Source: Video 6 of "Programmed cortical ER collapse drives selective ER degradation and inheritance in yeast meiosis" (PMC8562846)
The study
The authors film living diploid Saccharomyces cerevisiae (SK1 strain) in sporulation medium, where cells go through meiosis and form spores (gametes), and ask what happens to the ER during this programme and how it is controlled.

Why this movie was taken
It is one of a set in which proteins known to tether the ER to the plasma membrane are each tagged and imaged through meiosis. This one shows a wild-type background with the tether Tcb2, a tricalbin and integral ER membrane protein, tagged with GFP at its own gene (green), and the histone Htb1-mCherry marking chromatin (magenta). Wide-field epifluorescence, deconvolved, single panel, cells in a microfluidic chamber at 30°C. One image every 10 min for 16 h; the clock in the frame reads hr:min. Scale bar 2 µm. Parts of neighbouring cells may enter the field.

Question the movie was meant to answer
Where is Tcb2 in the cell as meiosis and spore formation proceed, and does its distribution or signal change relative to the state of the chromatin?

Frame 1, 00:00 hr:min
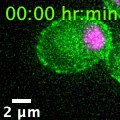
This diploid yeast cell has not yet divided its nucleus: Htb1-mCherry marks a single compact chromatin mass about 2 µm across, lying toward the end of the cell that abuts a neighbour. That fits any stage from meiotic entry through prophase I, which the histone alone cannot separate.

Yeast ER consists mainly of the nuclear envelope and a cortical network held close beneath the plasma membrane, with a few tubules linking them. Tcb2 helps hold the cortical part in place. From other work, tricalbins are anchored in the ER membrane, carry a lipid-transferring SMP domain, and reach across the gap with C2 domains that bind plasma-membrane lipids. Here Tcb2-GFP traces the cell edge as a broken, patchy rim, as expected if the cortical ER is a network touching the membrane at discrete sites. No distinct ring surrounds the chromatin, so Tcb2 is not obviously enriched at the nuclear envelope. The weaker interior haze is probably out-of-focus cortex plus autofluorescence, perhaps with some internal pool.

Meiosis will split this nucleus twice, and new membranes will then enclose the products as spores within the old cell. The experiment asks whether Tcb2 keeps its hold on the cortex throughout, or is moved or lost at a particular chromatin stage.

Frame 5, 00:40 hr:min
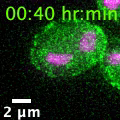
The cell has completed the first meiotic chromosome segregation: Htb1-mCherry stays in one mass through 00:20, but by 00:30 two dimmer masses lie toward opposite ends, so anaphase I fell within that ten-minute gap. The first frame can therefore be narrowed to shortly before this division, probably late prophase I or metaphase I rather than early meiosis. Yeast nuclei divide without dismantling their envelope, so the spindle pulls the chromosomes apart inside it.

By 00:40 one chromatin mass has stretched to nearly 3 µm. A meiosis II spindle may be starting to elongate it, but the other mass is not clearly stretched, and its spindle could be pointing along the viewing axis.

Tcb2-GFP still marks a patchy cortex after the split, so meiosis I did not strip the tether from the cell edge. At 00:40 the rim is more uneven and looks thicker beside the neighbouring cell. This could be early cortical ER reorganisation or simply a shift in focus; one frame cannot decide.

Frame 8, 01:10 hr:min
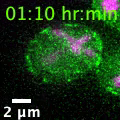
The cell is now in anaphase II. One of its two nuclei stays stretched through 00:50, both are compact with short tails at 01:00, and by 01:10 Htb1-mCherry is drawn into a cross whose four ends reach toward different parts of the cell, with the end farthest from the neighbour faint and probably out of focus. Two meiosis II spindles, crossing in projection, are probably pulling sister chromatids apart, about 40 min after anaphase I. The stretching at 00:40–00:50 was therefore not yet sister separation, because that mass shortened before the cross appeared.

Tcb2-GFP keeps its place at the cell edge while the sisters separate, so the tether has not left the cortex. The band facing the neighbour stands out at least as strongly at 01:10 as at 00:50. Elsewhere the rim is a dashed line of segments and dots, weaker than at the start, which fits discrete contact sites but also a cell that has shifted in focus. Tcb2 does not gather around the chromatin. If the cortical ER is to be pulled away during this division, these tethers do not show it yet.

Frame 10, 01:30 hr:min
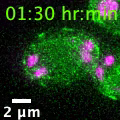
The cell has finished its second chromosome segregation: Htb1-mCherry is still drawn out in tails at 01:20, but by 01:30 it forms four compact masses, two at each end. This confirms the two-spindle reading. Each end probably received one product from each spindle, with prospore membranes enclosing them, though neither marker shows those membranes. The lower neighbour is nearly in step: its chromatin is stretched at 01:20 and has become two bodies by 01:30.

Tcb2 stays at the mother cortex through this step. The cell is somewhat dimmer than at 01:20, at the edge and in the interior together, so the rim looks fainter. Against that interior, however, it stands out as much as before: an arc lines the side facing the neighbour, and patches mark the opposite end and the long sides. The lower neighbour, at the same stage, also keeps a bright rim. Tether release at anaphase II exit is therefore not evident, although the dimming could hide a small loss. Without an ER marker, the bulk of the cortical ER could still be moving while tethered patches stay. Speckles near the far pair of chromatin masses are too weak to show transfer to the nuclei.

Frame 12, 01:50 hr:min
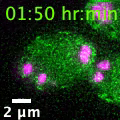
The four meiotic nuclei have now settled: Htb1-mCherry loses most of its tails and becomes rounder, with the far pair moving slightly apart and the near pair overlapping in this view. The spindles have probably disassembled, so the cell would be leaving meiosis II and closing its prospore membranes, which are not marked.

Tcb2 is still at the mother cortex. The arc beside the near nuclei is a little weaker than at 01:30, and short patches mark the rest of the edge, while a speckled haze fills the space between the nuclear pairs. In the study's companion recordings, Tcb1 and Tcb3 likewise stay in cortical patches after four chromatin masses form, whereas a marker of the ER lumen gathers inward. Tricalbins may therefore remain on ER left at the plasma membrane while other ER moves away, but no marker here follows that other ER.

A partly visible upper neighbour with undivided chromatin keeps a stronger peripheral signal, which may be cell-to-cell variation. The arc lies close to the chromatin but is one-sided and follows the cell edge, so Tcb2 transfer to the nuclear envelope or forming spores is not shown.

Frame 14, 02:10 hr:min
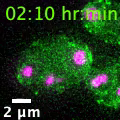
The cell is probably beginning spore maturation, with its four nuclei taking up positions as prospore membranes close around them. In the far pair, one nucleus stays at the cell end while the other moves inward along the side, widening the gap from about 1.9 to 2.6 µm; its dimming at 02:00 and recovery suggest it also shifted in depth. The near pair overlaps more fully and now looks like one rounded mass, which is stacking in this view, not fusion.

Tcb2 keeps its arrangement at the mother cortex. The beaded arc facing the neighbour contrasts with the interior about as strongly as during the second division, and a few patches mark the far end. The arc follows the cell edge with a gap from the chromatin, supporting cortical ER over a nuclear-envelope pool. No ring forms around any nucleus, so Tcb2 inheritance by spores is not shown.

The upper neighbour has probably just gone through anaphase I: its large chromatin mass sends out a thread at 02:00 and is abruptly smaller and rounder by 02:10, with the other half presumably outside the view.

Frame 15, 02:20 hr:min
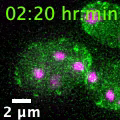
The four meiotic products are now spread through the cell as separate nuclei, the arrangement expected as each packs into its own prospore. The near mass resolves into two compact Htb1-mCherry bodies about 2.2 µm apart, confirming stacking rather than fusion. The far-end nucleus moves inward by about 1 µm while its partner dims, probably going out of focus, so the wider gap at 02:10 did not last. Such shifts could reflect prospore expansion or the whole set rolling within the cell.

Tcb2 stays behind as the nuclei rearrange. The arc becomes a broader, beaded patch but keeps its place at the cell edge while the nearby chromatin shifts, the best evidence so far that this pool is cortical rather than nuclear-envelope. Patches also persist at the far edge, and none of the nuclei gains a ring. The interior haze is fainter, so the arc now stands out more clearly against it; bleaching, gradual turnover or a focal change could each dim the interior. The upper neighbour, whose visible chromatin stays small and round after its probable first division, has a strong patchy rim.

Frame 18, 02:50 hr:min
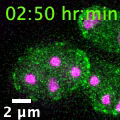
The cell seems to be holding its four spore nuclei in place while the prospores around them probably expand. Htb1-mCherry bodies become rounder and keep their order, the far pair separating from about 1.9 to 2.6 µm. The nucleus that fades at 02:40 and recovers by 02:50 is changing focus, not losing chromatin.

Tcb2 holds steady at the mother cortex. The near patch persists as a beaded edge arc, and thin segments remain at the far end, well outside the nuclei and without rings around them. This fits ER contacts on the mother cell's plasma membrane outside the forming spores. The interior haze dims slightly by 02:40 and then levels off, so wholesale degradation is unsupported.

The upper neighbour is probably between its two divisions. Its visible chromatin elongates from 02:30 and is two-lobed by 02:50, and a second mass comes into view at the field edge, as expected for the other product of meiosis I. Its rim stays patchy, so it will offer a second chance to see how cortical Tcb2 behaves during meiosis II.

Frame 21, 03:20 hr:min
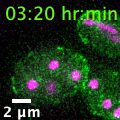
The main cell is in a stable post-meiotic state, probably still maturing its spores. Its four Htb1-mCherry nuclei keep their arrangement, and two dim together at 03:10 before the upper one fully and the lower one partly recovers. That points to a depth or focus change, not chromatin loss.

Tcb2 remains at the mother cortex almost two hours after meiosis II. The beaded arc facing the neighbour is about as strong as it was before the second division, and the far-end segments and interior haze also persist, with no rings around the nuclei. ER contacts lasting on the mother plasma membrane, outside the spores, are the simplest reading.

The upper neighbour is now in a clear anaphase II: two compact masses at 03:10 become chromatin drawn across at least 3.5 µm by 03:20, with another strand beside it. Its Tcb2 rim stays patchy and shows no sudden thinning as the sisters separate, repeating what the main cell did at this stage.

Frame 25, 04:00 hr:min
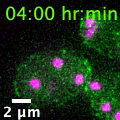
The upper neighbour finishes meiosis II, and its Tcb2 also stays largely at the cortex. Its Htb1-mCherry stretches further at 03:30, with a thin strand reaching toward the field edge, then retracts into a broad mass that resolves into two bodies at the visible end by 03:50. With the second strand at 03:20, this supports two spindles each delivering a product there; the opposite pair is outside the view.

Its rim flickers but does not thin lastingly: through 04:00 it stands out about as well as during the division, while the cell interior slowly dims. A second cell passing the same stage therefore gives no support for Tcb2 leaving the cortex at anaphase II exit, although only part of its edge can be seen.

The main cell keeps its near arc and far-edge segments. One nucleus nearly disappears from 03:50 and another dims briefly; continued defocus is likelier than chromatin loss, but the first needs to reappear.

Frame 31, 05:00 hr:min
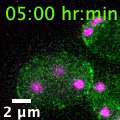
The main cell is in a prolonged post-meiotic plateau, probably spore maturation, with no visible redistribution of Tcb2. Its missing fourth nucleus returns at 04:20, then fades again, while the upper nucleus dims at 04:30, recovers, and dims again at 05:00. This meets the test set at 04:00: Htb1-mCherry is moving through focus rather than being lost, as expected if the four products are packed at different depths in the tetrad.

Tcb2-GFP stays in the beaded arc facing the neighbour, in a short segment at the far end and in the interior haze, still without nuclear rings. These ER contacts are durable, lasting more than three hours after meiosis II. A zone beneath the nuclei carries only about half the signal of the rest of the cell; it could be the mother vacuole, which would exclude an ER protein, though it is not marked.

The upper neighbour looks similar. Its two visible nuclei overlap, then separate, and its Tcb2 is brightest in an arc at the cell end with a thinner line along the side. Its rim still contrasts with the interior an hour after meiosis II, so persistence at the mother cortex is not peculiar to the main cell.

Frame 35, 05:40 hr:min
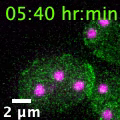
The main cell remains in its post-meiotic plateau, with no clear new movement of Tcb2. Its three obvious spore nuclei keep their arrangement. The upper one is strong at 05:10, weak at 05:20–05:30 and strong again at 05:40, and the faint fourth nucleus reappears at those same two bright times. Such joint recovery fits a shifting focal plane through a tetrad packed at several depths, not changes in histone.

The Tcb2 crescent beside the neighbour probably widens for the same reason: it is broad when those nuclei sharpen and narrower at 05:30. That suggests a curved patch of ER against the mother cell's plasma membrane, viewed at different depths, rather than new tether recruitment. The far-end segment becomes indistinct after 05:10, so its durability is less certain than the crescent's.

In other work, lysis of the vacuole after gamete formation releases proteases that degrade what is left in the mother cell outside the spores (PMC6711709). The persistent crescent, and a zone beneath the nuclei that stays dark, give no sign of such clearance yet.

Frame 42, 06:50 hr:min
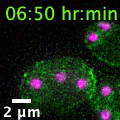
The main cell remains in its post-meiotic plateau, and its spore nuclei probably shift together as the tetrad tilts or rolls. Two Htb1-mCherry bodies dim at 06:20 and recover by 06:30. The far nucleus then moves along its end of the cell, bringing the three visible nuclei closer to a line, while the middle one dims. The fourth is not clear after 05:50, even when its former partner brightens at 06:30, so the joint recovery seen at 05:40 does not always hold. Defocus still explains this better than chromatin loss.

Tcb2 contacts on the mother cortex persist around the turning set. The broad patch facing the neighbour sharpens into a thin beaded line at the cell edge, as expected for cortical ER seen edge-on. Small foci and a short far-side segment are visible again, supporting lasting contacts there rather than new recruitment. The zone beneath the nuclei is still poor in Tcb2. The upper neighbour also keeps a thin line along its side. Neither cell shows nuclear rings or wholesale clearance.

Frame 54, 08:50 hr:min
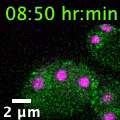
The main cell leaves its long plateau in an abrupt step: Tcb2 loses its hold on the mother cortex while the spore nuclei keep their order. The beaded crescent facing the neighbour, long-lived but not permanent, weakens gradually from 07:50 yet is still a bright broken line at 08:20. By 08:30 both it and the far-side rim have dropped sharply, and at 08:50 only dots remain, some of which may belong to the neighbour. As the rim weakens, the dark zone beneath the nuclei fills with haze, from about half to three-quarters of the signal above it.

Vacuolar lysis would explain this best, breaking down mother-cell ER outside the spores as the vacuole opens. In other work it destroys unprotected mother-cell material, and GFP partly survives the proteases (PMC6711709), so the haze may be freed GFP rather than intact Tcb2. The vacuole is unmarked, and defocus or autofluorescence could contribute.

A hooked Tcb2 patch near the far nucleus appears by 07:00 and brightens to a compact body, joined by Htb1-channel signal at 08:10–08:20. It is fading by 08:50. It may be collapsing ER with autofluorescent material, or overlap with the defocused fourth nucleus. No nuclear rings form.

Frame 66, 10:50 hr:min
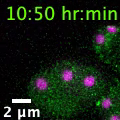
The main cell has lost nearly all the visible organisation of Tcb2 at its cortex. The edge dots remaining at 08:50 are mostly gone by 09:10, and no arc returns through 10:50, even though the Htb1-mCherry nuclei dim at 09:30 and 10:30 and sharpen again between. Recovering focus does not bring the cortex back, so defocus alone is unlikely.

What remains is a fairly even speckled haze, now nearly as strong beneath the three nuclei as above them. This fits vacuolar lysis digesting mother-cell ER and leaving dispersed GFP or fragments, although autofluorescence may contribute and spore cytoplasm must account for some of it. The nuclei keep their spacing and gain no Tcb2 rings, suggesting that spores are spared while the mother cytoplasm is dismantled.

The lower neighbour keeps a bright Tcb2 patch beside its chromatin, separated from the main cell's haze by a dark gap, and the upper one keeps patches near its nuclei, so the collapse is not simultaneous across cells.

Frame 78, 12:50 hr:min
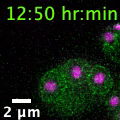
The main cell now looks like a packed tetrad, with GFP signal appearing at the margins of individual spores. A faint outline surrounds the spore nearest the neighbour by 11:50, and at 12:50 it is a beaded circle nearly 3 µm across, well outside the compact Htb1-mCherry mass. The far spore also gains a curved edge, and the cell contour becomes lobed. These outlines fit the spore cortex rather than the nuclear envelope.

Spores may be placing Tcb2, newly made or inherited, into cortical ER beneath their own plasma membranes. The signal is weak, however, and spore-wall autofluorescence or sharper focus could contribute, since the outline is less distinct at 12:30.

The haze beneath the three nuclei fades relative to the spores by 12:00. What is left there is probably partly spore cytoplasm, perhaps the fourth spore with its nucleus out of focus.

The lower neighbour's bright patch persists through 12:00 and then fades, leaving only a weak trace to 12:40. This is probably a later loss of mother ER, though defocus is possible.

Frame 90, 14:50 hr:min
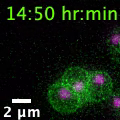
The spores now carry Tcb2-GFP signal around their own edges, in the pattern expected of cortical ER beneath new plasma membranes. Rims that were faint through 13:30 become beaded outlines around three spores by 13:40–13:50 and remain traceable to 14:50, well outside the Htb1-mCherry chromatin and with no nuclear rings. This persistence strengthens the inheritance or new-synthesis reading at 12:50, although the spore wall may contribute autofluorescence.

Between 14:20 and 14:30, within one ten-minute interval, the tetrad abruptly becomes more compact. The middle nucleus shifts about 1.2 µm, the far one about 0.7 µm and the one nearest the neighbour about 0.5 µm, and the hazy rounded region beneath them disappears. The ascus probably collapsed around its spores, rolled, or both, stacking an out-of-focus fourth spore with the others. The junctions become much brighter while the total signal of the tetrad changes by only about 5%, so overlapping rims and sharper focus explain the brightening better than new Tcb2.

The middle chromatin now sits at the upper spore's lower edge, so it may belong to the fourth spore instead.

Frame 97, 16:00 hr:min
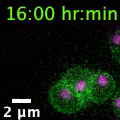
The tetrad has settled into a stable, packed state, with no new redistribution of Tcb2. The three visible Htb1-mCherry nuclei keep their spacing while the spores drift together by a fraction of a micron. The compact arrangement reached by 14:30 therefore lasts, as expected if the ascus collapsed around its spores.

Tcb2 remains in beaded rims well outside the chromatin, without nuclear rings. The rim of the spore nearest the neighbour fades and sharpens between time points, so it is probably flickering with focus and noise. The strongest signal stays at the junctions beside the middle nucleus, where overlapping spores would add their rims. That nucleus still cannot be assigned to one spore.

Overall, Tcb2 is cortical before meiosis, stays on the mother cortex through both divisions and for about seven hours afterward, then disperses abruptly, and finally appears around spores. Tcb2-bearing ER captured by the spores, or new synthesis, could supply that last pool; this movie cannot separate them, or exclude some wall autofluorescence.

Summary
Tcb2 helps hold the cortical ER beneath the plasma membrane, and in this cell it stays on the mother cortex long after meiosis. At 00:00 Tcb2-GFP lines the cell edge in patches around one undivided nucleus. The rim survives anaphase I (between 00:20 and 00:30), anaphase II (01:10–01:20) and the appearance of four chromatin masses (01:30). Edge and interior dim slowly together on the far side, roughly halving by 05:00, which bleaching, turnover or focus could explain; the arc facing the neighbour changes little through 03:40.

The main change comes about seven hours after meiosis II. Between 08:20 and 09:10 the edge signal collapses on both the near and far sides, while a dark zone beneath the nuclei fills with haze. Vacuolar lysis probably breaks down mother-cell contents then, though no marker shows it. Outlines appear around individual spores from 11:50 and are clear by 13:50. The tetrad becomes compact between 14:20 and 14:30 and stays so to 16:00.

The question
The movie answers this largely. Tcb2 is cortical through both meiotic divisions, with no abrupt change when the chromatin segregates (00:30, 01:30) and no visible nuclear rings at any time. The upper neighbour passes its second division (03:20–03:50) with its visible rim kept. Tcb2 leaves the mother edge hours later (08:20–09:10), while the spore nuclei remain intact, and GFP signal finally rings the spores (13:50–16:00). Companion recordings agree: Tcb1 and Tcb3 stay in cortical patches after four masses form, whereas a luminal ER marker gathers inward. Tricalbins may thus mark a part of the ER left at the mother plasma membrane. Without a general ER marker this movie cannot show that separation, nor tell spore inheritance from new synthesis. Single-plane blur, drift and few cells limit intensity comparisons.

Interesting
1. Mother cortex keeps Tcb2 for about seven hours after meiosis II. It may be tethered ER left outside the spores and excluded from inheritance. I am confident that it persists, less so of its fate. Imaging Tcb2 with a luminal ER marker and a prospore-membrane marker would test this.

2. The cortex collapses within about 50 min, as the dark zone fills. In other work vacuolar lysis destroys material left outside the gametes (PMC6711709), and a companion recording of the tether Ist2 shows its cortical patches lost around the time the vacuole membrane breaks up. I am fairly confident of the timing and moderately of the cause. A vacuole-membrane marker with Tcb2, and mutants blocked in lysis, would test it.

3. Spore outlines appear some ten hours after meiosis II. Spores may rebuild ER contacts with their own plasma membranes as they mature. I am moderately confident, because wall autofluorescence could contribute. Untagged cells would control for that, and photoconverting Tcb2 before meiosis II would separate old from new protein.

